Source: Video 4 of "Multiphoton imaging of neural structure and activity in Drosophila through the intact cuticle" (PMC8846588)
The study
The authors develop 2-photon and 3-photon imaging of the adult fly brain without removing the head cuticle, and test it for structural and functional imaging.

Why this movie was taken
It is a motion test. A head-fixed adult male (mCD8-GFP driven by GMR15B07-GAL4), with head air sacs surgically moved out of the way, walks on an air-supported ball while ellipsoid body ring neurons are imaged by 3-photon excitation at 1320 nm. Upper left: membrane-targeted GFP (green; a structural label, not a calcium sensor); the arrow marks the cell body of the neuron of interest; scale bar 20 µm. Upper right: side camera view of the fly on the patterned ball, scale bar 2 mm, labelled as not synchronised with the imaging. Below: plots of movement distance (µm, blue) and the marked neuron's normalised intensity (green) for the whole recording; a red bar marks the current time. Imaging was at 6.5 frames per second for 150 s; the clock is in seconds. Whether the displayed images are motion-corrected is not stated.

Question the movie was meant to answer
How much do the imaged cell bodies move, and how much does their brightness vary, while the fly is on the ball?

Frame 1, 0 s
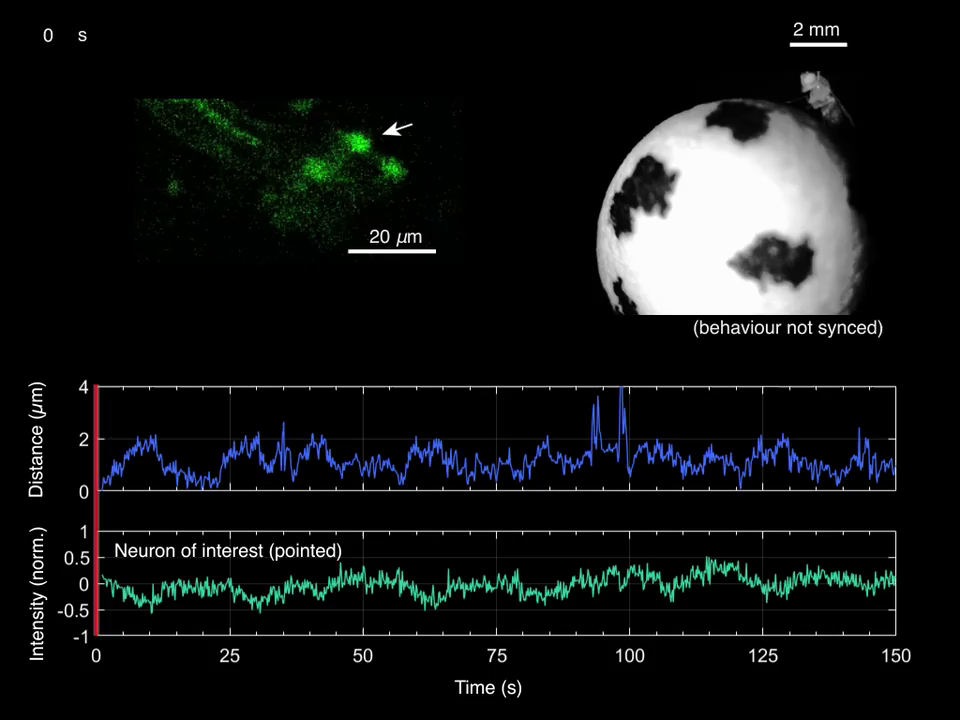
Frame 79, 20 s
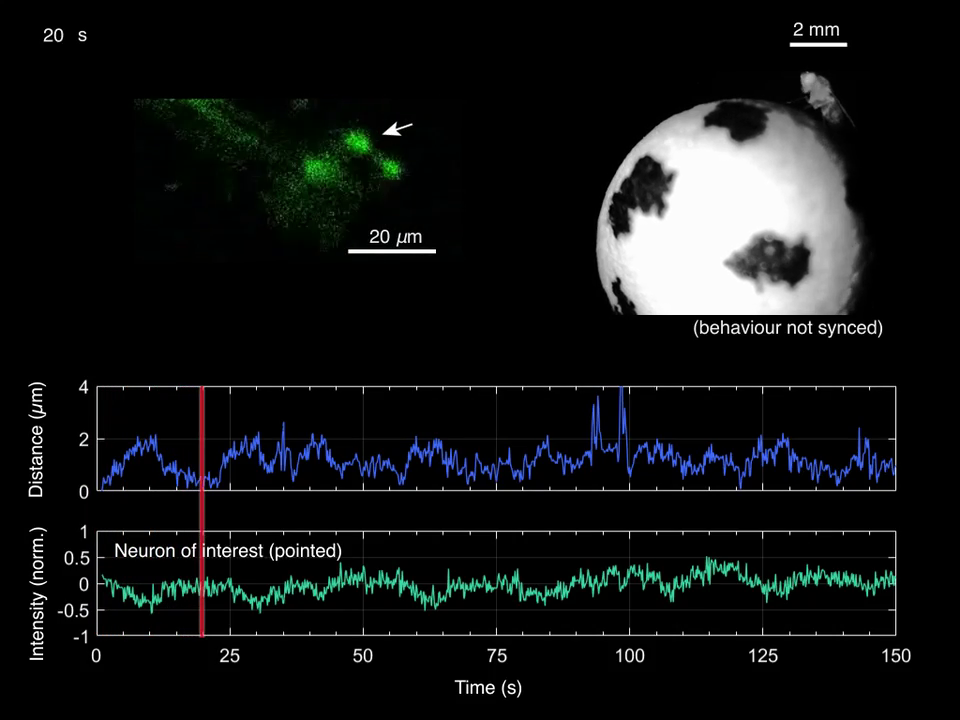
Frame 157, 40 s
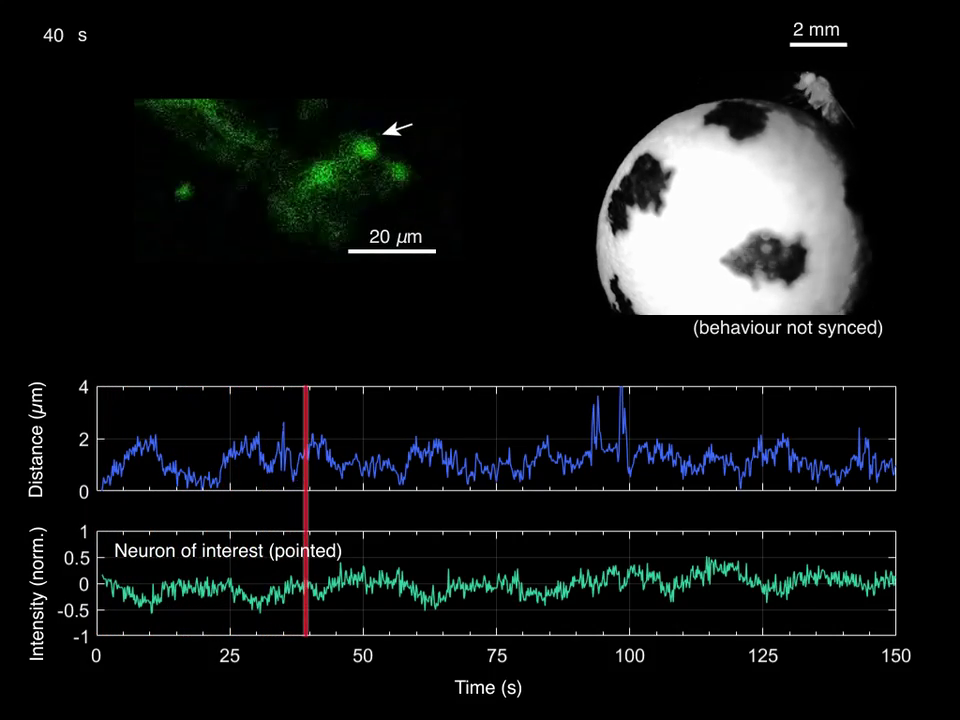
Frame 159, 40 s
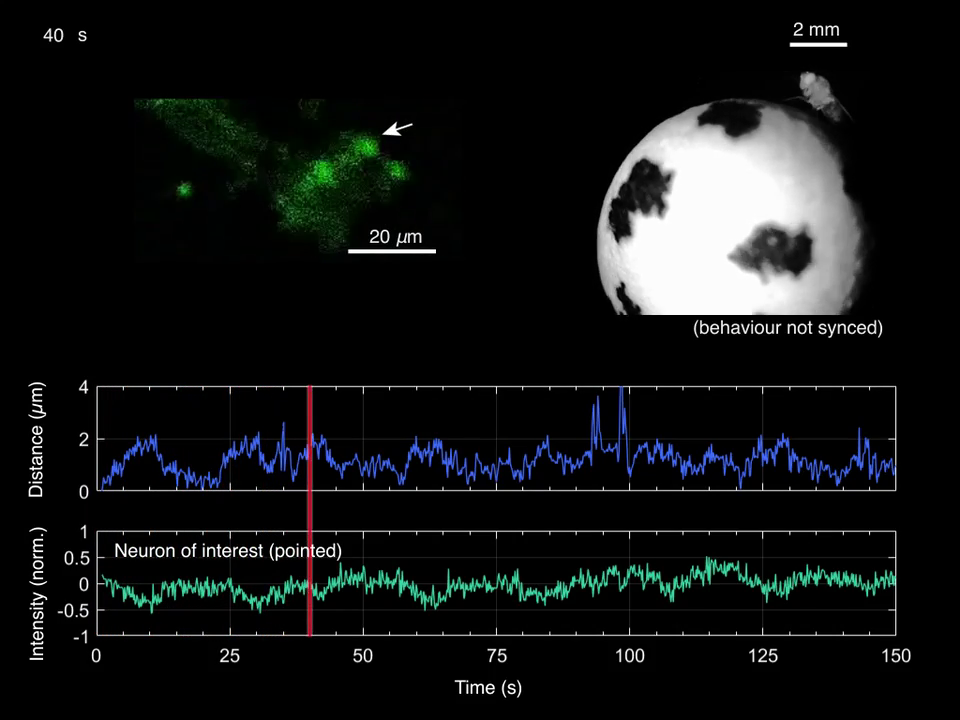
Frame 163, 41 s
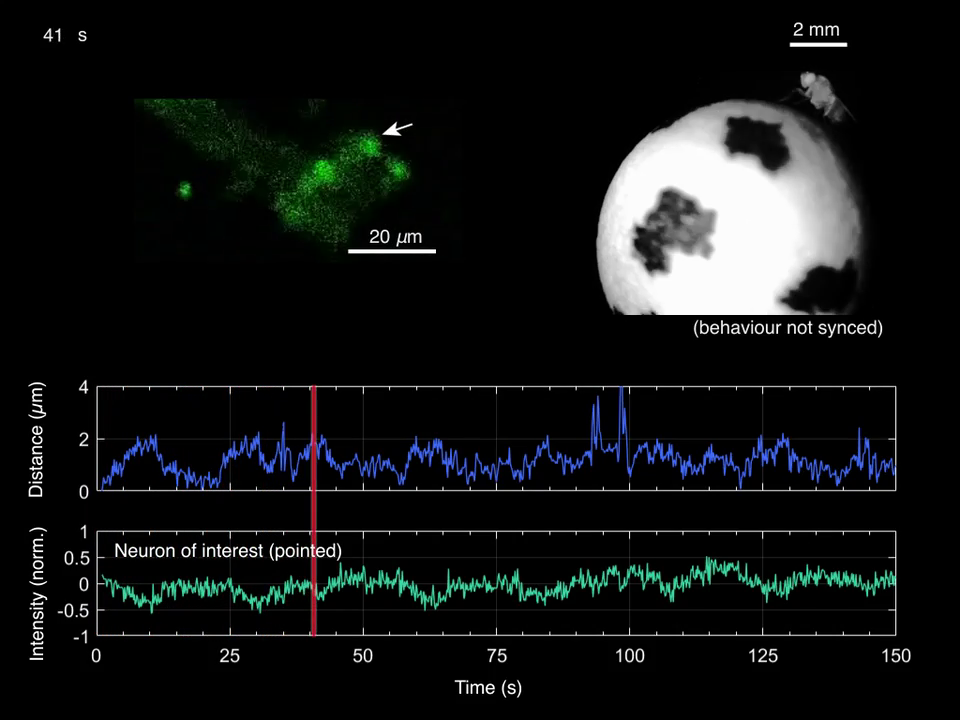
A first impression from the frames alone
Slow recurring brain swing, about every 20 s, that continues while the ball is still. Frames and trace: eight outward excursions of about 2 µm (near 8-11, 27-31, 40-43, 60-65, 83-85, 103-107, 128-130 and 143-145 s). Most peaks are 20-22 s apart. The swings occur before about 40 s and after about 113 s, when the ball barely moves, as well as during turning. This is far slower than strides. Established: adult fly heart activity alternates in direction, and gut or crop contractions are slow. Inference: an internal pump or visceral rhythm, rather than walking, may set most of the slow brain motion. The behaviour view is unsynchronised, and eight irregular cycles do not prove periodicity.

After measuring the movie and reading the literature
Fly brain slowly swings about every 20 seconds
In one recording of one head-fixed fly, three tracked brain cells shift together by about 2 micrometres, sideways and through focus, eight times in 150 seconds at uneven intervals averaging 19 seconds; the cause is untested.

What cannot be tested comes first. This is one recording of one fly, no other movie can replicate it, no fixed landmark is in view, and the behaviour camera is unsynchronised. The cause of the motion is therefore open.

The motion itself is real. Three of three tracked cell bodies shift together (x r 0.93-0.94, y r 0.91-0.96) by about 2 um. In each swing the marked cell dims while its left neighbour brightens and a small left spot appears. Opposite brightness changes in a structural label mean the focal plane moves through the tissue; this depth component adds to the first reader's account.

Eight swings peak at 9, 29, 41, 63, 84, 107, 127 and 143 s; five of seven intervals are 20-24 s, the others 12 and 17 s. Autocorrelation of x, y and depth peaks at 19-21 s, above autoregressive noise (p <= 0.001), and the interval spread is small (p 0.014). Against a clean rhythm: the published distance trace alone is not periodic (p 0.63), nor is marked-cell brightness alone (p 0.076, 0.33), and one brightness ratio is borderline by spectrum (p 0.054). The first half is weak (r 0.26-0.27). I call it recurring and roughly 20 s, not a fixed oscillator. Vertical shift leads depth by about 2.3 s, with one loop sign in eight of eight swings; the x-y loop is nearly flat in two of eight.

The reader's inference, an internal pump rather than walking, is possible but unproven. Four of eight swings fall where the displayed ball is nearly still, but that clip is not time-matched. Side-view motion is unrelated to depth, yet leg motion correlates weakly with displacement size (r 0.22, p 0.08), so behaviour stays open. A cycling holder or stage also stays open. Heartbeat aliasing is very unlikely. My odds: internal rhythm 50%, behaviour 25%, apparatus 18%, chance 6%, aliasing 1%.

The paper plots the waves in Figure 3-figure supplement 4, gives the 1.3 um average and concludes motion is not an issue. The nearest known report I opened warns that muscles make the fly brain throb and the focus move; mosquito heartbeat reversal is about three times faster. What is left as new is the approximate timing and ordered path in a single fly. Imaging brain and cuticle together, with the heart and abdomen filmed in synchrony in several flies, would decide it.

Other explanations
1. Behaviour-driven (posture, abdomen or leg effort), about 25%. FOR: leg, fly and abdomen motion show weak positive correlations with displacement size (r 0.22, 0.18, 0.17; p 0.08, 0.11, 0.12); x sd is larger in the middle part (0.89 um) than early (0.67) or late (0.52), although the middle includes the jumps. AGAINST: no relation with depth or image speed (p 0.41-0.97); 4 of 8 swings (9, 29, 127, 143 s) fall where the displayed ball moves little; y sd 0.53, 0.65, 0.64 um. Both sides are weak because the side view is labelled unsynchronised: 'continues while the ball is still' is untested.
2. Stage, holder, airflow or thermal cycling, about 18%. FOR: all cells shift together and no fixed landmark is in view. AGAINST: uneven intervals. Not excluded.
3. Slow random drift that looks rhythmic, about 6%. FOR: 8 events, two short intervals, weak first half, three non-significant tests. AGAINST: p <= 0.001 (AR1-3), CV p 0.014.
4. Aliased heartbeat, about 1%. The slow wave is in both the trace from 6.5 Hz data and the roughly 1.3 Hz images; a heart near 4.8 beats/s does not alias to 0.05 Hz at 6.5 Hz.
5. Neural signal: not a candidate. GFP is structural and brightness changes oppose between neighbours.

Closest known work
Nearest opened: PMC12648594 (passages), an adult fly 2-photon protocol: the brain throbs if attached muscles twitch and the focal plane can move along z; cut muscle 16, glue the proboscis. Same: brain motion and focus shift inside the prepared head. Differs: no period or loop in the passages read; cuticle opened. Left as new: the approximate 19 s timing and the ordered lateral-then-depth path, in one fly.
PMC8846588 (source, passages): plots this recording, does not describe the rhythm.
PMC2944847 (passages): mosquito heartbeat reversal, anterograde runs 3.96 s, retrograde 2.30 s, with abdominal contractions. Same: slow alternation of flow toward the head. Differs: species, about 3 times faster, brain not imaged. It cites Wasserthal 2007 for Drosophila, NOT opened, so I have no Drosophila reversal period.
PMC6447591 (passages): fly heart about 4.8 beats/s; aliasing only.
PMC6197219, PMC9411199 (passages): nerve cord imaging with gut removed or displaced; no slow brain rhythm in passages read.
PMC8623483 and PMC6121077 (opened, search terms not matched); PMC12214772 (larva).
PMC5007674, PMC11418177 (abstract only): air sac ventilation in other insects.

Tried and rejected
Period in the plotted unsigned distance: none (p 0.63); in marked-cell brightness alone: none (p 0.076 and 0.33). Side-view motion against swing: nothing significant, best leg against displacement r 0.22, p 0.08, unsynchronised. Videos 5 and 6 as replicates: registered activity displays. Video 3 for z calibration: different field, saturated. Best match between tracked image and plotted trace was at two image steps, about 1.5 s, so times are good to 1-2 s. Three-dimensional loop from x: dropped, since the x-depth lag is one sample and 2 of 8 x-y areas are near zero.

